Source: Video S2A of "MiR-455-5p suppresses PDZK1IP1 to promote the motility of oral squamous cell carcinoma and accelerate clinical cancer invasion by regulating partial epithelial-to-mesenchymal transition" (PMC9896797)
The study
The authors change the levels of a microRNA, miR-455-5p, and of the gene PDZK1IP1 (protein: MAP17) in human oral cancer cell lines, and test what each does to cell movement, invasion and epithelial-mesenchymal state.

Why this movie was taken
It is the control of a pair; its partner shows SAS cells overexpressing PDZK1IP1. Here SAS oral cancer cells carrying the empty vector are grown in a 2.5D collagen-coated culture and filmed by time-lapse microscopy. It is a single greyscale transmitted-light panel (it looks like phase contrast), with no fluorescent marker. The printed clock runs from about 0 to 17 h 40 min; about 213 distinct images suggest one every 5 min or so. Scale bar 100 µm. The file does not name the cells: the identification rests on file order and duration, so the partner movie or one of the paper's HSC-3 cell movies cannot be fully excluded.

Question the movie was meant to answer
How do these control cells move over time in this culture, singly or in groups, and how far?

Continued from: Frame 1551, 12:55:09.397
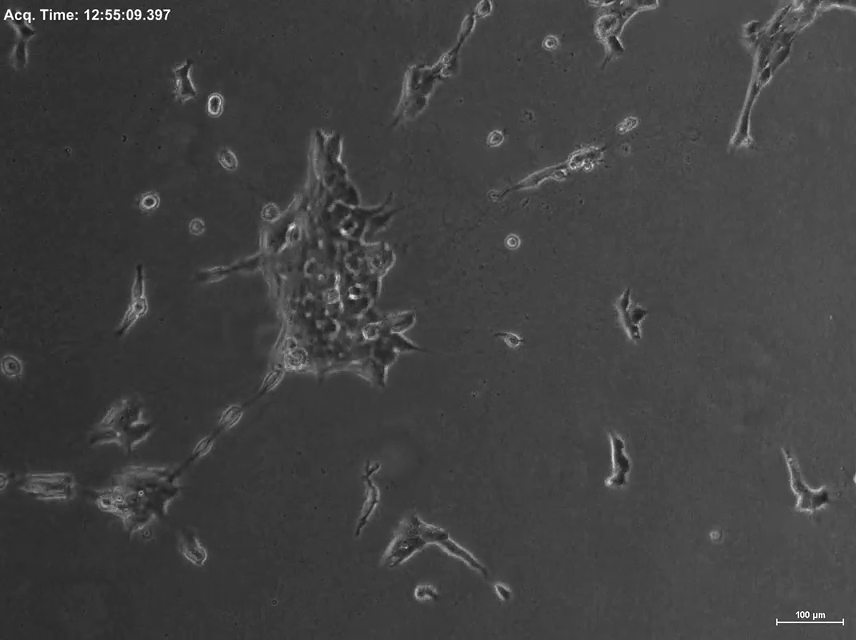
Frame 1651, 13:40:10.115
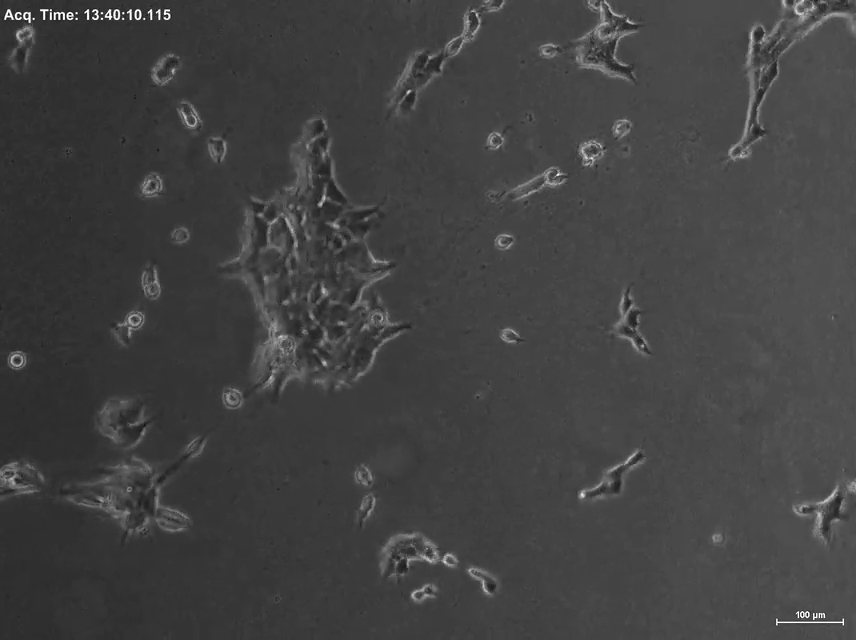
The bridge joining the island to the lower group fails within about 20 minutes, so those single-file contacts bore tension only briefly. A middle cell rounds by 13:10, a gap opens by 13:20, and it ends up beside the island's lower-left corner, while the lower group keeps its own short arm and docks a nearby single cell.

The island's left arm also recoils between 13:00 and 13:10, leaving a rounded cell that travels about 50 µm and pairs with a nearby spindle. Yet the island itself spreads: its left flank bulges outward, then develops pointed corners by 13:35, the docked shoulder cell disappears into it, and interior cells look flatter. Its lower right fingers retract by 13:20, then spikes regrow. Protrusion has probably gained on contraction across the body, with traction shared along a broad margin.

Outside the upper left, a sharply round single becomes two-lobed by 13:20 without a partner arriving, which is probably mitosis. The lower chain's arm takes up a neighbour, stretches, and snaps by 13:35.

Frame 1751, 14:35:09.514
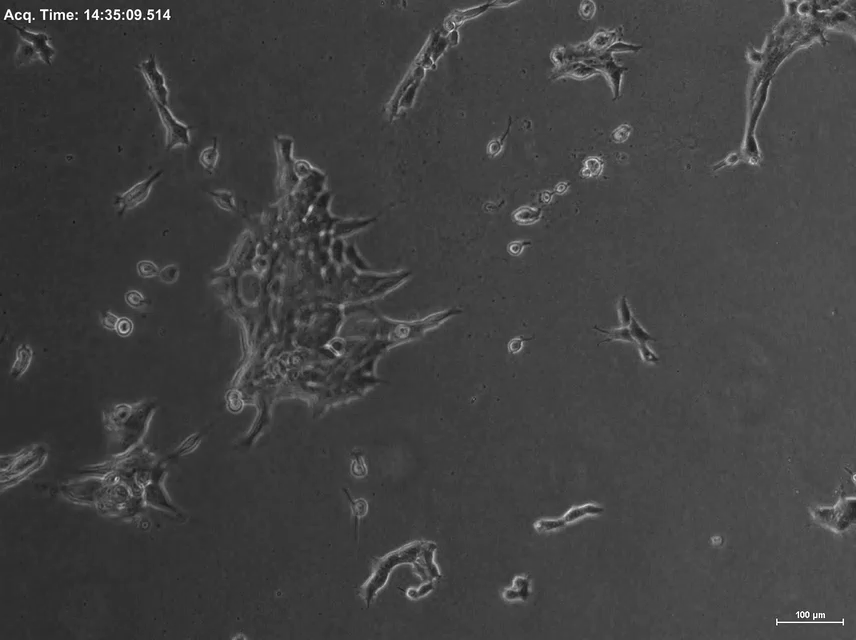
The island keeps spreading, now recruiting by advancing its margin as well as by reeling cells in. It widens from about 290 to 375 µm, spikes included, while its interior flattens, so protrusion still outweighs contraction. Its lower right spike lengthens by about 70 µm (over 1 µm/min), and a thin, smooth sheet fills in behind it, probably lamellae of follower cells. At the lower left corner, the expanding edge reaches a nearly stationary rounded cell, which docks by 14:35. At the upper left the balance reverses: a spike lengthens until about 14:15, then a separate spindle lies off that margin, most likely its tip cell. Beside the thin sheet, a rounded cell inside the island splits across a bright straight plane between 14:15 and 14:20, most likely completing mitosis while the body spreads; a newly rounded cell at the apex may be entering it.

Small groups mainly swap partners. An upper-left cell touches a neighbour by 14:00, releases it by 14:25 and remains joined to another cell in a chain; a nearby doublet member leaves for a rounded single. The lower chain regains its snapped arm by 14:00 but loses it again by 14:10, then curls around its doublet.

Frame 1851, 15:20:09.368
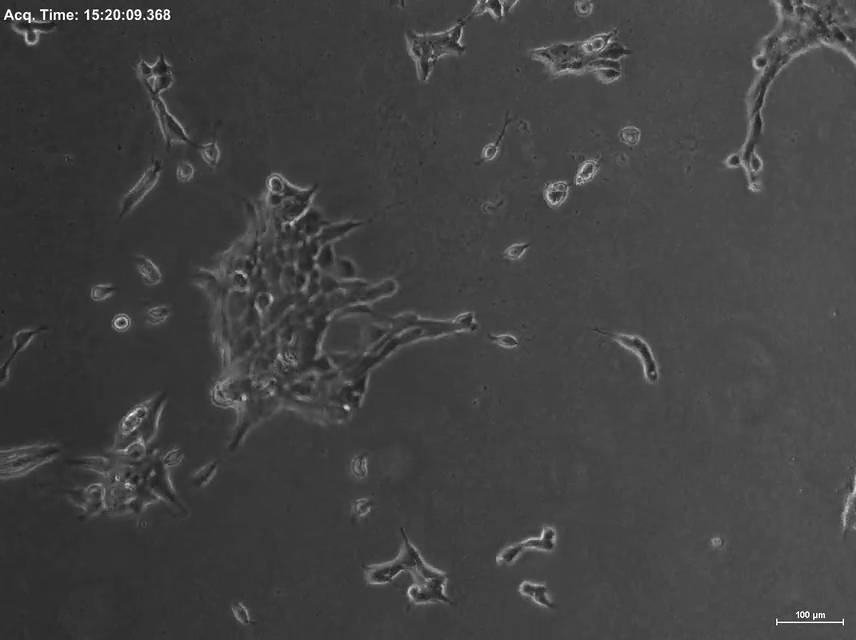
Outward traction on the island is now concentrated in a few arms, and its spread margin is no longer advancing everywhere. The lower right arm reaches another 25 µm or so, but its base narrows and the thin sheet behind it opens into a window from about 15:00. By 15:05 the window's centre looks like bare matrix, although a faint band still crosses it, so the sheet noted earlier was not stable cover. A single cell elongates and approaches the arm's tip, without docking. The lower-left spike lengthens by roughly 60 µm, then its tip cell separates by 15:15 while the stub shortens, consistent with released tension.

Just below the apex, the rounded cell becomes two-lobed by 14:45 and its products flatten by about 15:05, probably a division. The apex spike beside it retracts between 14:50 and 14:55, leaving another sharply round cell, which may be preparing to divide.

In the lower group's upper lobe, a rounded cell becomes several bright lobes by 15:00, possibly division or blebbing. Elsewhere, the upper chain's lower part abruptly compacts by 15:15, the upper-left chain reaches a neighbour, and the detached shoulder spindle moves away at about 1.5 µm/min while rounding.

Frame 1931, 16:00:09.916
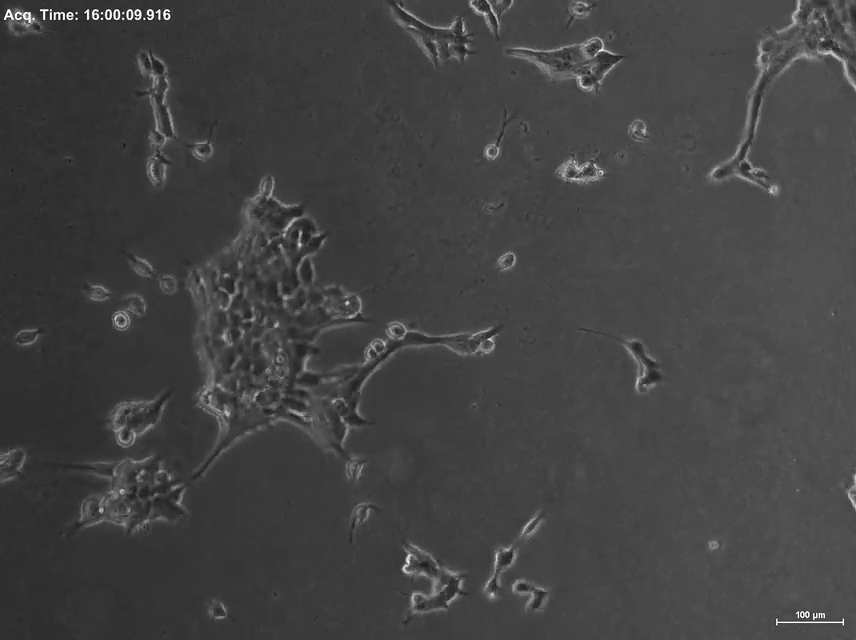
The island re-forms contacts across gaps that had opened, pulling on several anchors at once. Its lower-left tip cell docks on the lower group, and the recoiled stub regrows to meet it by about 16:00, restoring a thin bridge. The lower-right corner extends roughly 50 µm to a nearby single cell. Between these two points the margin becomes a smooth concave arc, probably actomyosin cable tension between anchored corners.

The right arm touches the approaching cell by about 15:35 and draws it in as its new tip by 15:50. The window's upper rim parts from the arm, so the gap now opens to the outside.

Division recurs inside loaded tissue. A rounded cell on the thin arm becomes two-lobed by 15:50, another below the apex shows a bright plane across it by 15:45, and one within the lower group by 15:30; all stay attached, most likely mitosis without loss of adhesion. The apex cell itself does not clearly divide.

Elsewhere, two rounded singles join by 15:35 and compact, a spindle docks end to end on the upper-left chain, and the lower group's lobed upper part separates by 16:00.

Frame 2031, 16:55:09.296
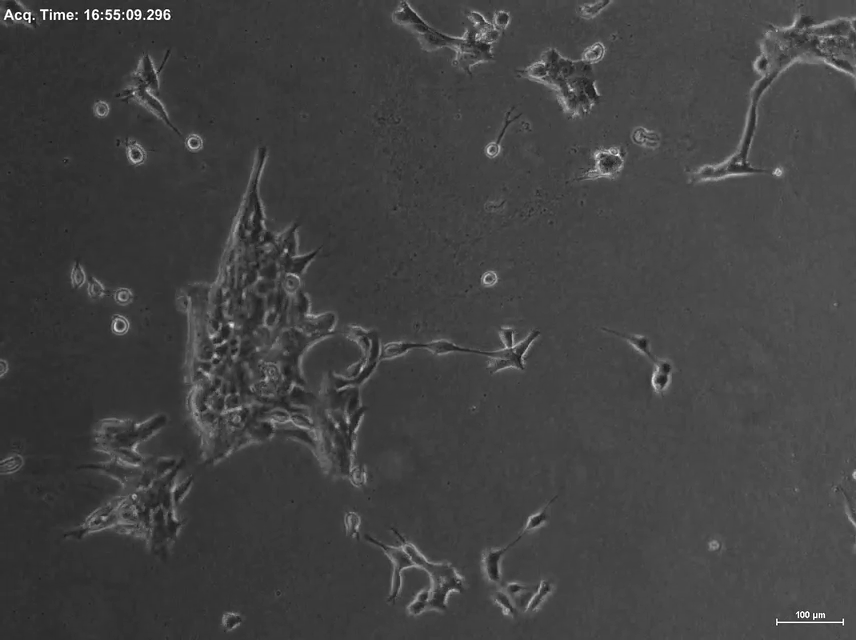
The island stretches along two axes while closing its margin around the window. A second rounded cell on the arm, at the gap in the window's rim, becomes two by 16:10, and the nearer product meets the upper rim by about 16:15; probable division thus supplies the cell that closes the opening. The opening rounds into a ring by 16:45, as expected if cells re-form junctions and tension smooths the edge, but by 16:55 the new contact has thinned to a fine thread. Beyond the ring, the arm thins into a file of spindle cells, and its tip fans out and advances roughly 55 µm, about 1 µm/min, so pulling is again borne by few contacts.

The sharply round apex cell elongates by 16:20 to lead a spike rising about 45 µm, so my suggestion that it was preparing to divide is not supported. The left flank straightens into a smooth, spread edge, and a rounded single docks at its upper corner by 16:10. The lower-left bridge shortens after 16:45; whether contact persists is unclear.

In the lower group's separated upper part, a rounded cell becomes two-lobed by 16:10, then flattens, probably mitosis; that part appears rejoined by 16:45. The upper-left chain instead breaks from 16:20, leaving rounded singles, though one reattaches.

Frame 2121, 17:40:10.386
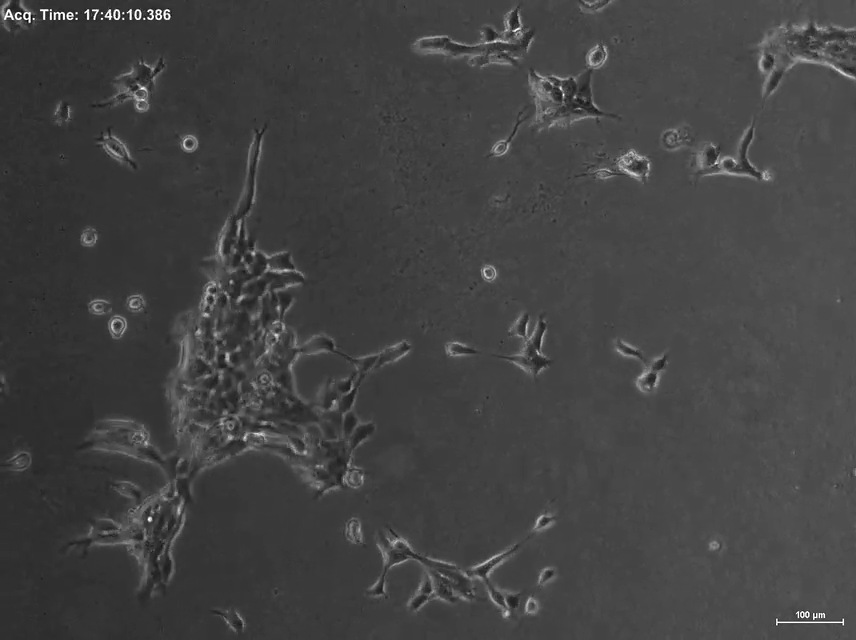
The island gives up one overloaded connection and strengthens another. The right arm, a file of spindle cells led by a fanned tip, parts between about 17:10 and 17:20; the outer cells leave together, so their own junctions outlast the one that failed. The ring around the window does not hold continuously: its upper rim draws back from the island between 17:00 and 17:10, leaving at most a hair-thin thread, then reaches it again by about 17:15–17:20 and is stretched into a thin strand as the opening enlarges. At the lower-left corner, by contrast, the bridge whose contact I had left uncertain is clearly continuous by 17:10 and thickens as the lower group narrows and aligns with it, probably with more junctions sharing the load. The apex spike rises another 35 µm or so.

Below, the lower chain joins the neighbouring spindles by 17:30. In the upper-right group, a long strand thins until a gap or fine thread remains. A rounded cell on the upper-left chain becomes two-lobed by 17:40, probably mitosis.

Overall, these control cells move mostly in cohesive but repeatedly exchanging groups, while singles make runs of roughly 50–150 µm; any MAP17 effect needs the partner movie.

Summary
These cells behave as a loosely cohesive collective, probably balancing integrin traction and actomyosin contraction against reversible cadherin adhesion. By 2 h the upper group had moved about 150 µm as one body while the central island contracted, its area falling by roughly 30%. The upper group then tore, and its broad end joined the island by 3:40. From 5 to 7 h the island recruited neighbours and extended arms. From 7:20 to 10:30 detachment dominated, as the lower group's arm and the island's upward and right arms parted, usually at thin necks, with the stubs often recoiling. The island spread from about 13 to 14:35, reaching roughly 375 µm across, then pulled through fewer arms. Its bridge to the lower group formed by 12:30, failed by 13:20, re-formed by about 16:00 and was thickening by 17:10, whereas the right arm broke by 17:20. Probable divisions recurred among singles and within groups, so growth and recruitment both changed group size; the island covered about three times its starting area by 17:00.

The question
The movie answers this partly. The cells move both ways: most visible motion is in cohesive groups that repeatedly lose and regain members, while singles and pairs travel between them. Singles make runs of roughly 50–150 µm at about 1–3 µm/min, separated by pauses, and some barely move. The island's centre ends about 300 µm from its start by 17:00 (0.3 µm/min on average), but the pace is uneven: its net shift is under 100 µm up to 8:20, then about 330 µm, near 0.6 µm/min. Merger, recruitment and uneven spreading contribute, so this is not pure migration. The frames at 2:00, 4:35, 12:30 and 17:10 show group motion and joining. One field with a few cells followed gives no population average, and the cell line's identity is inferred. Any PDZK1IP1 effect needs the partner movie.

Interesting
First, thin connections often fail, while the final thickened bridge holds to the end. Sharing load across more junctions could set a group's breaking point. The pattern is moderately certain, though the lower group's reinforced arm also failed; the mechanism is a guess. Imaging E-cadherin with traction force microscopy, then mildly inhibiting myosin, would test it.

Second, rounded cells become two within groups without detaching, for example in the island at 4:45, 9:15, 10:55 and 14:20 and on the loaded right arm at 15:50 and 16:10, where one product closed the rim of the window. In HeLa cells, mitosis weakens grip on matrix but strengthens adhesion to neighbours (PMC10104879), which would let dividing cells stay in a pulling group. Mitosis is likely but unproven here; H2B and cadherin reporters would show division and junction retention.

Third, cells from the island and lower group approached each other along the faint line between them by 2 h. Tension-aligned collagen, or a trail left by an earlier cell, could guide encounters. Guidance is plausible, but few cells used the line. Collagen reflection or second-harmonic imaging, plus laser cutting of the line, would separate these explanations.

